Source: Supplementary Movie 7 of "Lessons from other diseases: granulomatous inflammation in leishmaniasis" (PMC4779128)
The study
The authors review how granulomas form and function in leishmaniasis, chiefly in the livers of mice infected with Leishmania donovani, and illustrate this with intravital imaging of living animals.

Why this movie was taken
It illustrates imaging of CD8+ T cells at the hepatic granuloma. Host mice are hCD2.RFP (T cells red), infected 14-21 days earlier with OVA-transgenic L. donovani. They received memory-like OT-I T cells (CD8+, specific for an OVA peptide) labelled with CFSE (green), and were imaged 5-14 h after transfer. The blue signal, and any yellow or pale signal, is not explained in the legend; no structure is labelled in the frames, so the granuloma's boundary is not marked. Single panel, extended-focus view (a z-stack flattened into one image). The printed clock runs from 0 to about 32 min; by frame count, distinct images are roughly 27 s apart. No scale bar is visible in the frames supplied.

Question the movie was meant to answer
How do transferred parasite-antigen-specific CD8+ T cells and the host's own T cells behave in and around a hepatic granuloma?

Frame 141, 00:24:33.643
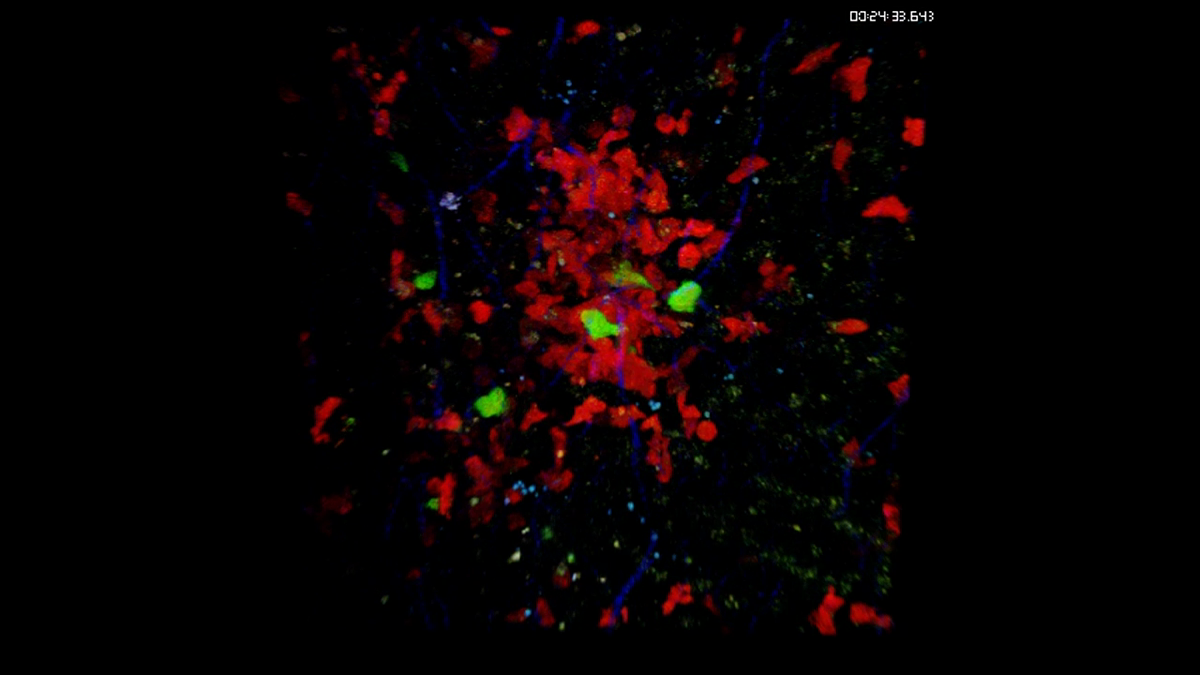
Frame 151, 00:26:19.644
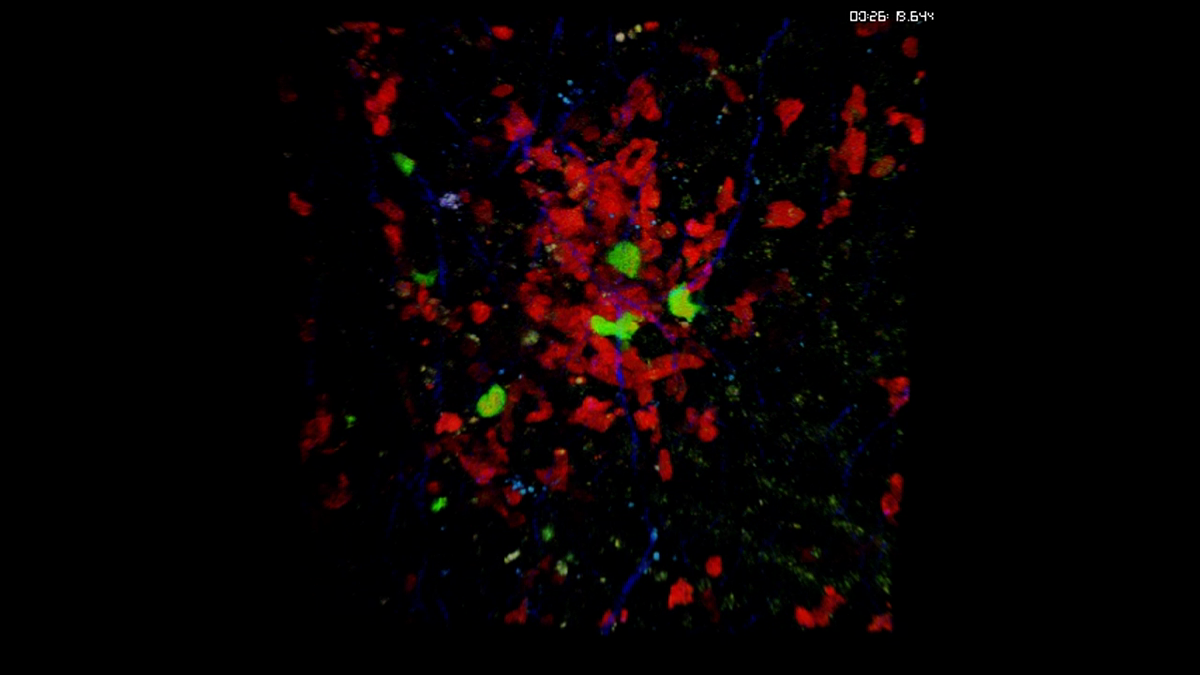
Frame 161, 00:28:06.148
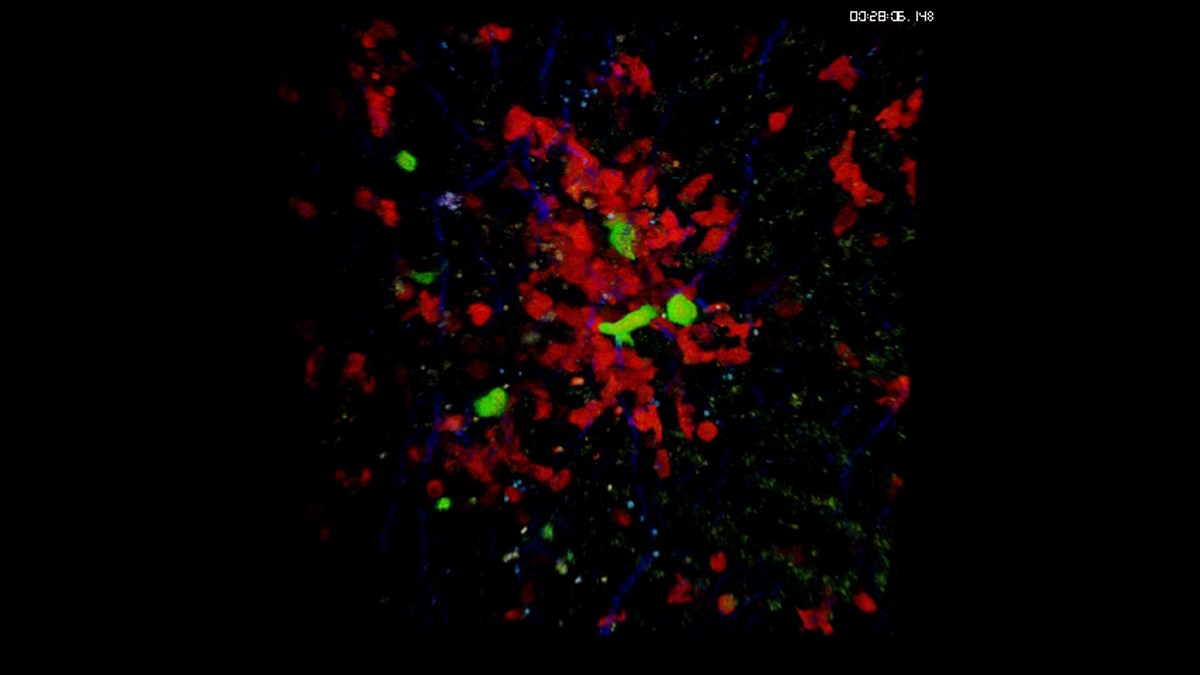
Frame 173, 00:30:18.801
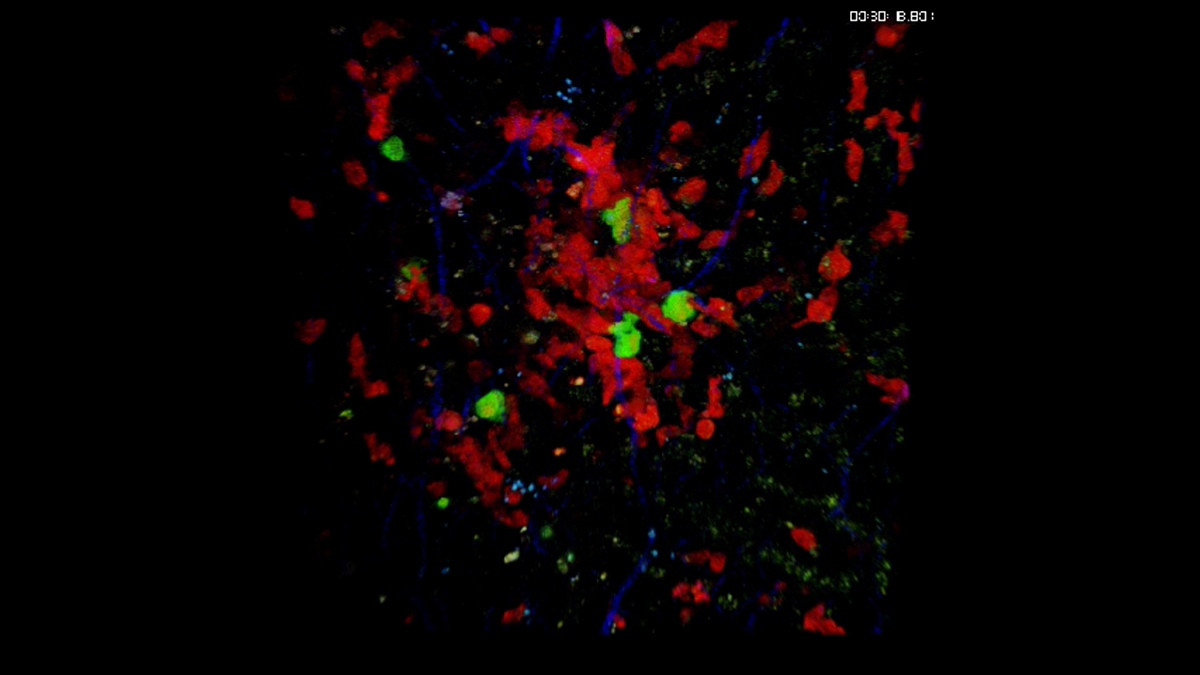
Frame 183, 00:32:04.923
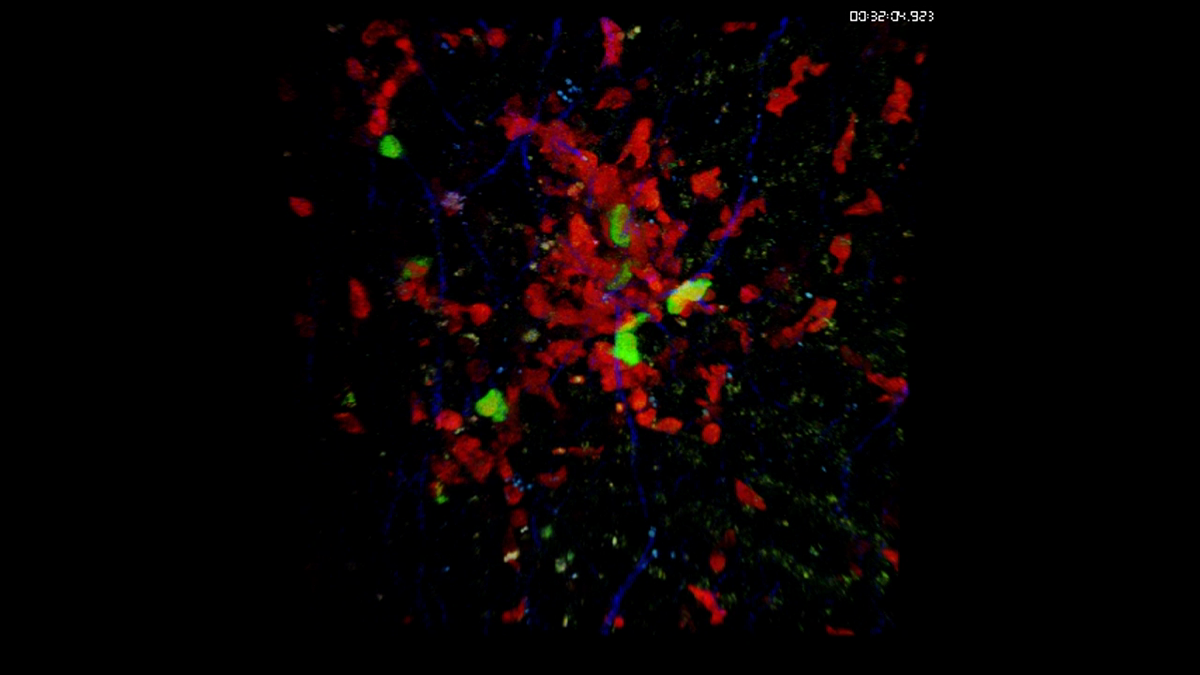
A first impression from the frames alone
The resident OT-I cell's protrusions trace the rim of a persistent dark gap, as if cupping an unlabelled cell. Seen: a gap lacking RFP and CFSE persists next to the resident OT-I cell from about 24.5 min, although host cells around it reshuffle. The OT-I cell's shapes follow its border. The dumbbell and then the rod run along its upper side (frames 146-161). The side foot becomes a second leg along its near side (frame 167). Bulk then settles on that near side (frames 172-177), and an arm again reaches along the upper side (frame 183). Established: T cells can crawl over an antigen-presenting cell without stopping, and infected Kupffer cells present antigen in these granulomas. Inference: the alternating arms noted as competing fronts may be one cell scanning the surface of a single unlabelled macrophage. That would make this the best candidate in the movie for antigen-directed behaviour. The gap could also be a lumen, a hepatocyte or empty space in the flattened view.

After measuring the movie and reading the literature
T cell beside a dark patch, not cupping it
In one mouse liver granuloma, a transferred T cell comes to lie beside a dark patch, but its outline follows the patch no more closely than chance predicts, and the patch's fixed dim specks look like those of ordinary liver tissue, although its identity cannot be proved without labels.

The test this claim most needs came out against it, and others cannot be run. In 0 of 11 time points did the OT-I cell follow the rim of the dark gap more closely than rotated copies of itself, and this held when only copies staying outside the gap were compared (0 of 11). Depth, gap identity and antigen recognition cannot be tested: the view is flattened and carries no macrophage or parasite label.

What is seen is one T cell beside one gap. After repeated frames were removed (73 images) and drift corrected, a roughly cell-sized area without T-cell label persists from about 24.5 min, while its shape changes and host cells had covered it earlier. The cell's dumbbell, rod, leg and arm are real. Measured against the gap as it stood before the cell came near, contact starts at frame 167 and lasts about 3 min.

Rim contact averaged 15% of the outline against 17% for rotations, although a synthetic crescent was detected by the same measure. The cell never overlapped the gap in 11 of 11 time points, which was not unusual on its own. Some results lean the other way: with a smaller gap mask, contact and non-overlap together were unusual at 2 of 19 time points. Non-overlap is not particular to this cell, because another OT-I cell avoided dark areas more clearly, at 7 of 11 time points.

The gap holds dim granules at a density within the parenchymal range, and 5 of 9 dark patches nearby are similar. In Movie 2 such specks lie in the liver plates between sinusoids, and hepatocytes are shown elsewhere by their autofluorescence. I infer parenchyma at about 50%. The inference is limited: gap granules are somewhat bluer, their stability alone is weak evidence, and Kupffer cells were masked in the Movie 2 measure. A Kupffer cell (about 20%) or chance overlap of depths (about 20%) remains possible.

The review's only figure shows a still of this movie with no gap marked. The laboratory's 2010 paper measured OT-I contacts with labelled Kupffer and infected cells, and probing by crawling liver T cells is described. Nothing supported here is new. No other opened movie contains labelled T cells, so repetition is untested.

The neighbourhood is real; cupping and antigen-directed scanning are unsupported, not disproved.

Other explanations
1. OT-I cell scanning an unlabelled Kupffer cell, infected or not (about 20%). For: infected Kupffer cells present antigen in this model (PMC2837408); cell-sized gap; contact at t65-72 in 8 of 8 time points; joint measure unusual at 2 of 19. Against: no excess rim contact, 0 of 11; short contact. Missing tests: Kupffer and parasite labels, z-stack, calcium reporter.
2. Chance juxtaposition at different depths in the flattened stack (about 20%). For: red cells projected over the site at t36 and t48. Against: no overlap of the focal cell with the t54-61 gap in 11 of 11. But non-overlap is not distinctive: for dark areas in general, the focal cell had 0 of 11 unusual time points and the right-hand OT-I cell 0 of 11, while the lower-left OT-I cell had 7 of 11. That last cell shows avoidance of dark areas is not peculiar to the cell claimed.
3. Sinusoid lumen or empty space (about 10%). Against: granules persist, but only as weakly as stated above.
4. Guidance by blue fibres. 22% of the rim lies within 5 px of a fibre versus 18% locally. Overlap exceeded rotations at 1 of 16 time points (t67, P 0.03; t66 was 0.09). Not supported, not excluded.
5. Drift, repeats, focus. Repeats removed, drift about 1 px in the window; the blue signal rises early and is roughly steady later. Does not explain the late gap.

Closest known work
Nearest, opened: PMC2837408, same laboratory and preparation. Same: CFSE OT-I cells at 5-14 h in granulomas with OVA-expressing parasites. It measures contacts with nanobead-labelled Kupffer cells and tdTomato-infected cells; with infected cells both frequency and duration depended on antigen. Differs: labelled targets and many cells; the passages read do not analyse protrusion shape around an unlabelled gap.
PMC7527534, review, opened: effector T cells crawl along liver sinusoids and extend protrusions through fenestrae to scan; hepatocytes are shown by green autofluorescence. Different diseases.
PMC8172142, review, opened: summarises the 2010 work; nothing on cupping in the passages read.
PMC6764016 and PMC3743839: listing only, not opened.
Left as new: nothing that the evidence supports.

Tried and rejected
A whole-image gap mask leaked into the background; its areas and its 0.79 correlation were discarded and the gap redefined in a local window. Gap masks from different times were used to avoid circularity, with a positive control. Rotations restricted to those staying out of the gap, and the other OT-I cells, were added as fairer tests. Fibre guidance was tested. Raw-blue phase correlation was replaced by registration on static puncta. Searches for liver CD8 protrusions and lipofuscin gave no closer primary report.

